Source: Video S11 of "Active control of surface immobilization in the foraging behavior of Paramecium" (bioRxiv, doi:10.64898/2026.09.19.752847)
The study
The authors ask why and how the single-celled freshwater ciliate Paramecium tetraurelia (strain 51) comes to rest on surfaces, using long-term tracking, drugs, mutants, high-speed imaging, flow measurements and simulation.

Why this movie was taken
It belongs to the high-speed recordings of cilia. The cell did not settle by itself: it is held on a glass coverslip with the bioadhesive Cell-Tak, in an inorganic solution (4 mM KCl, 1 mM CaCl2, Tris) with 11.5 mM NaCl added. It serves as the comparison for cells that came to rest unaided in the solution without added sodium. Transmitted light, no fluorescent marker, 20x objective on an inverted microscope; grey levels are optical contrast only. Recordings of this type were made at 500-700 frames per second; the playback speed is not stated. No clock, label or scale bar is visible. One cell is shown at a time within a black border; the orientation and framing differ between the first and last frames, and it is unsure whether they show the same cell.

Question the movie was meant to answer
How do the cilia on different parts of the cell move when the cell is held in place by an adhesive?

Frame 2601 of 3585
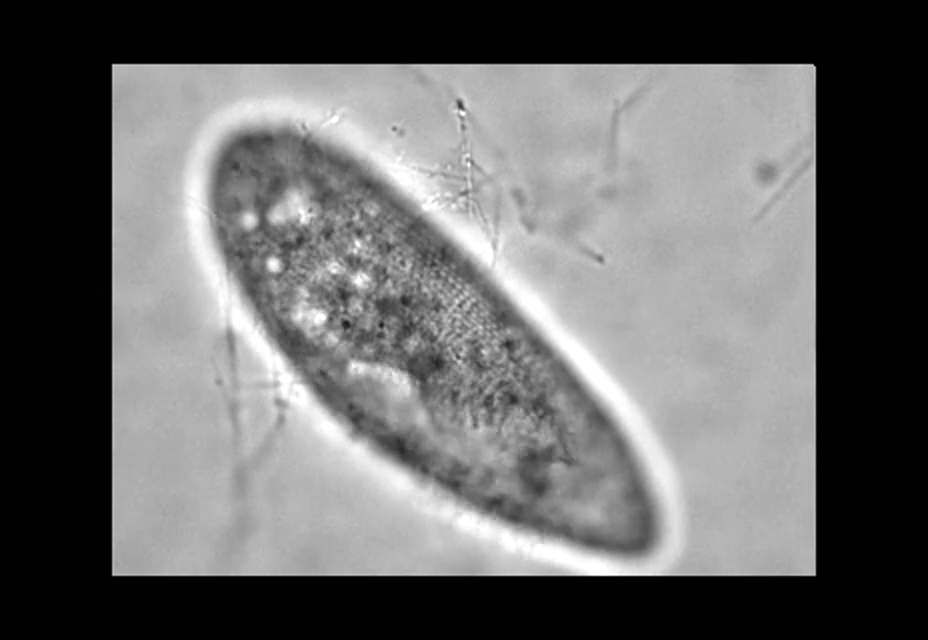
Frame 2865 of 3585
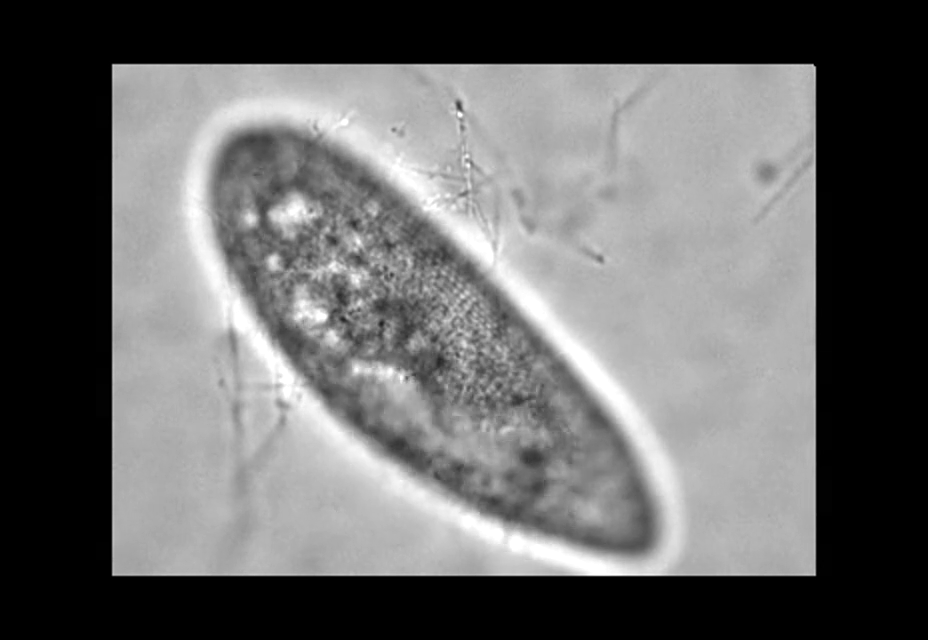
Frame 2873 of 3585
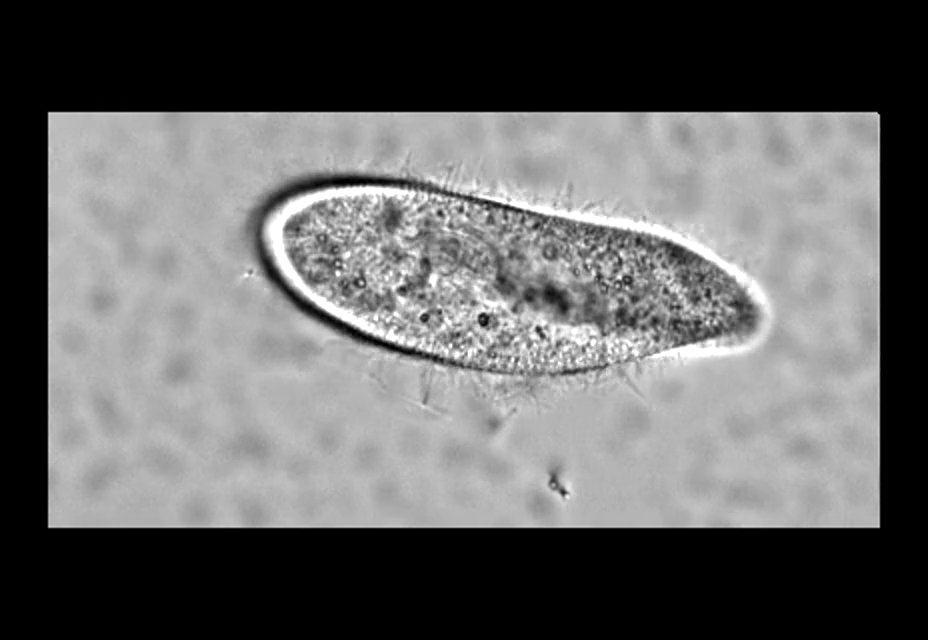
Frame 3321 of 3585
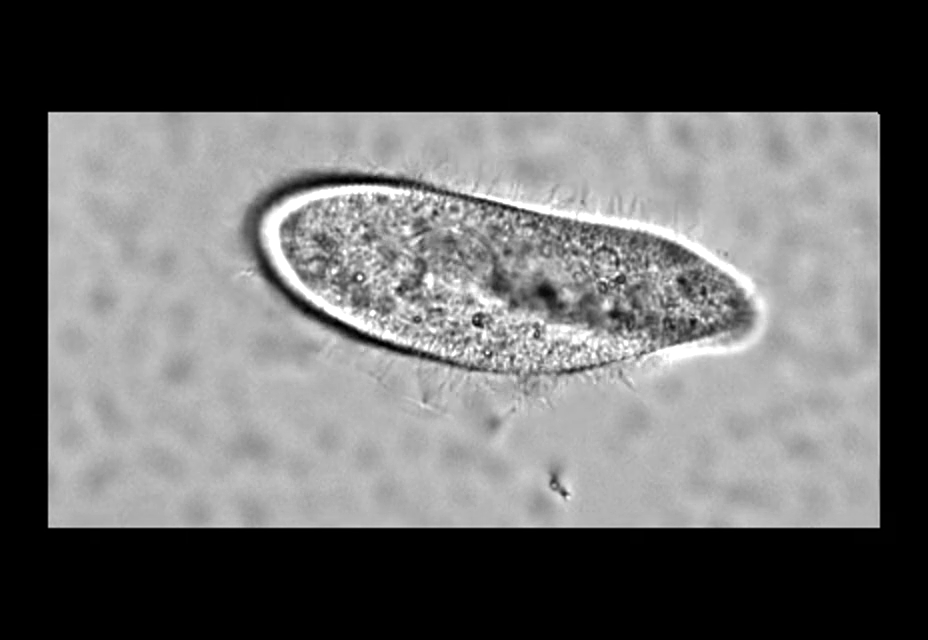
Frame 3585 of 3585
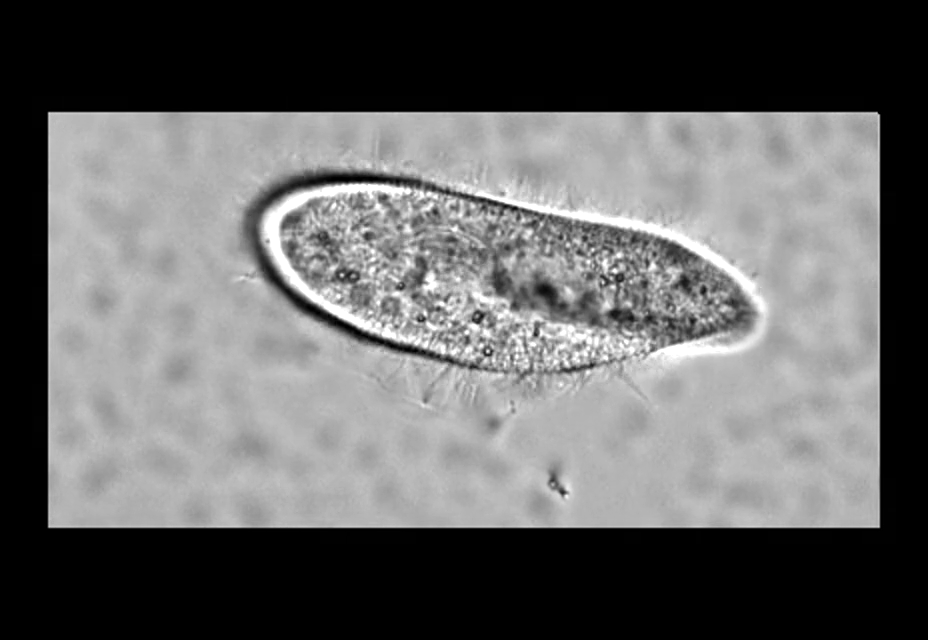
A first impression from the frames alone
A glued cell recoils as its probable contractile vacuole collapses. The notes measured a slow whole-body creep of about one percent of body length. It was followed by a spring-back of almost half that distance between about 3463 and 3511. The probable vacuole began to shrink at about 3451 and was gone by about 3499, so shrinkage began shortly before the recoil. Nearby debris stayed put, so stage movement is unlikely. Inference: the adhesive stores elastic strain and the recoil reports a brief drop in net ciliary thrust. Discharge might change cortical tension, surface contact or membrane state and so alter beating. Direct jet recoil seems unlikely, because inertia is negligible at this scale and the elastic link would relax only while force lasts. With one event, chance is a real alternative.

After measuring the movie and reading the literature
Glued cell jerks forward as its vacuole empties
One glued Paramecium shifted by about half a percent of its length while one of its water-expelling vacuoles emptied, but only 1 of 3 emptyings seen came with such a lengthwise shift and another glued cell made a smaller shift with no emptying seen, so a link is not shown and its cause was not tested.

Why the cell moved is untested: thrust, beat direction and adhesive strain could not be measured from every sixth frame, and there is one event.

What is seen is solid. In the fifth glued cell of Video S11 the whole body creeps about 6 px (1.2 % of its length), springs back 2.7 px between about frames 3469 and 3499, then creeps again. Both ends move equally and background patches stay still, so this is neither shortening nor stage movement. The step far exceeds the cell's usual 36-frame fluctuation (SD 0.28 px; next largest +0.54). A thin-walled vacuole in the anterior half collapses over the same interval, starting 6-18 frames earlier.

The interpretation fares worse. Maps of this same cell show the oral groove running to the right end, so that end is the front (Fig 7G-J). The spring-back is frontward. A drop in normal forward thrust would move the cell the other way; more forward thrust, or loss of a tailward pull, fits. A debris particle moved opposite to the cell during the jump, a weak hint of rearward flow.

Counts inside the movie speak against a fixed link: 1 of 3 clear collapses came with an axial jump. The posterior vacuole of the same cell emptied at about 3007-3055 during plain creep. Cell 1 emptied one at 181-241 with no axial step, though its front end swung sideways by about 1.9 px and partly back; similar swings occur later, so this case is ambiguous. Cell 2 crept tailward and jumped frontward about 2 px over 60 frames with no collapse seen, more slowly than cell 5. An out-of-focus discharge there cannot be ruled out. S10's self-settled cells moved less than 0.5 px in 36 frames but offered no collapse to test; S9 was not tracked.

Water-jet recoil fails on size, about 0.01 um expected against 0.7 um seen (inference). Marginal cilia showed no clear change, with one anterior dorsal patch 1.5 SD low.

I favour a spontaneous change in ciliary force or attachment that coincided with the discharge (about 65 %), for this cell only. A rough 7 % chance of such a match leaves a vacuole link at about 20 %, mostly the anterior-only form. The passages searched in the preprint and Figs 7 and S3 do not report it. The nearest paper opened, PMC9946239, shows spontaneous ciliary changes in Paramecium but, in the passages read, no vacuole link. Many anterior and posterior discharges in single glued cells, with all frames, would decide.

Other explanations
1. Discharge triggers a ciliary or attachment change (about 20 %, including the anterior-only form). For: timing and overlap in 1 event; cell 1's ambiguous sideways swing. Against: 2 of 3 collapses had no axial jump. Marginal frame difference in the recoil window lay within about 1 SD of the rest except the anterior dorsal patch (3.86 vs 4.67, SD 0.54, about 1.5 SD lower), which mildly favours this rival. The test is weak at this sampling and beat direction could not be measured.
2. Partial slip or release of an adhesive or trichocyst contact unrelated to the vacuole (part of the 65 %). No contact was seen to break; untested.
3. Drop in normal forward thrust with elastic return, as the first reader inferred (low; wrong sign if the cell beats forward, which was not measured directly).
4. Direct recoil from expelled water (below 2 %). A roughly 6.5 um vacuole holds about 150 um3; a force-free body in Stokes flow moves about volume/surface area, near 0.01 um against about 0.7 um (inference).
5. Cell shortening (about 3 %): both ends shift equally.
6. Stage, stabilisation or editing artefact (below 2 %): background patches still, no jump in frame difference.
7. Internal streaming fooling the tracker (below 2 %): the outline shows the same shift.

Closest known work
Nearest opened: PMC9946239 (keyword passages). Flow and electrophysiology of immobilised Paramecium; spontaneous avoiding reactions about 0.2 Hz, backward swimming 156 +/- 81 ms. Same: ciliary force changes spontaneously on this time scale. Left as new: a submicron frontward shift of a glued cell, and its single coincidence with an anterior vacuole discharge.
PMC8208649 (opened, keyword passages): review; contractile vacuoles expel water, membrane potential fluctuates about 1-3 mV; no vacuole-motility coupling in the passages returned.
PMC11839807 (not opened): Cell-Tak used to hold P. bursaria for digestive vacuole imaging.
PMC9344532 (not opened): Dictyostelium vacuole ejection at the cell rear; signalling, not recoil.
Five searches returned no paper on vacuole discharge moving a held ciliate; they cover titles and abstracts of open PMC papers only, and older work (e.g. Allen and Naitoh) was not accessible.

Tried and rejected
Stage movement (background still). Whole-body shortening (both ends alike). Ciliary pause or burst at the margin (no clear change, one patch 1.5 SD low, weak test). A second recoil in cell 5 at 3121-3199 (about +0.7 px, slow, no collapse; too small to count). Yaw before the recoil at 3457-3463 (about 1-1.5 px at the ends, near rotational noise; if real it would mean the force change began with the collapse). Collapses in S11 cell 4 and S10 cells 1, 3 and 4 (the changes inspected were filling, other vacuoles or beating cilia). Automatic masks for S11 cells 1-3 were imperfect, so those cells were re-measured with outline boxes. Not done: S9 tracking, S10 cell 2 inspection, cell 2 changes at 781-823 and 1327.

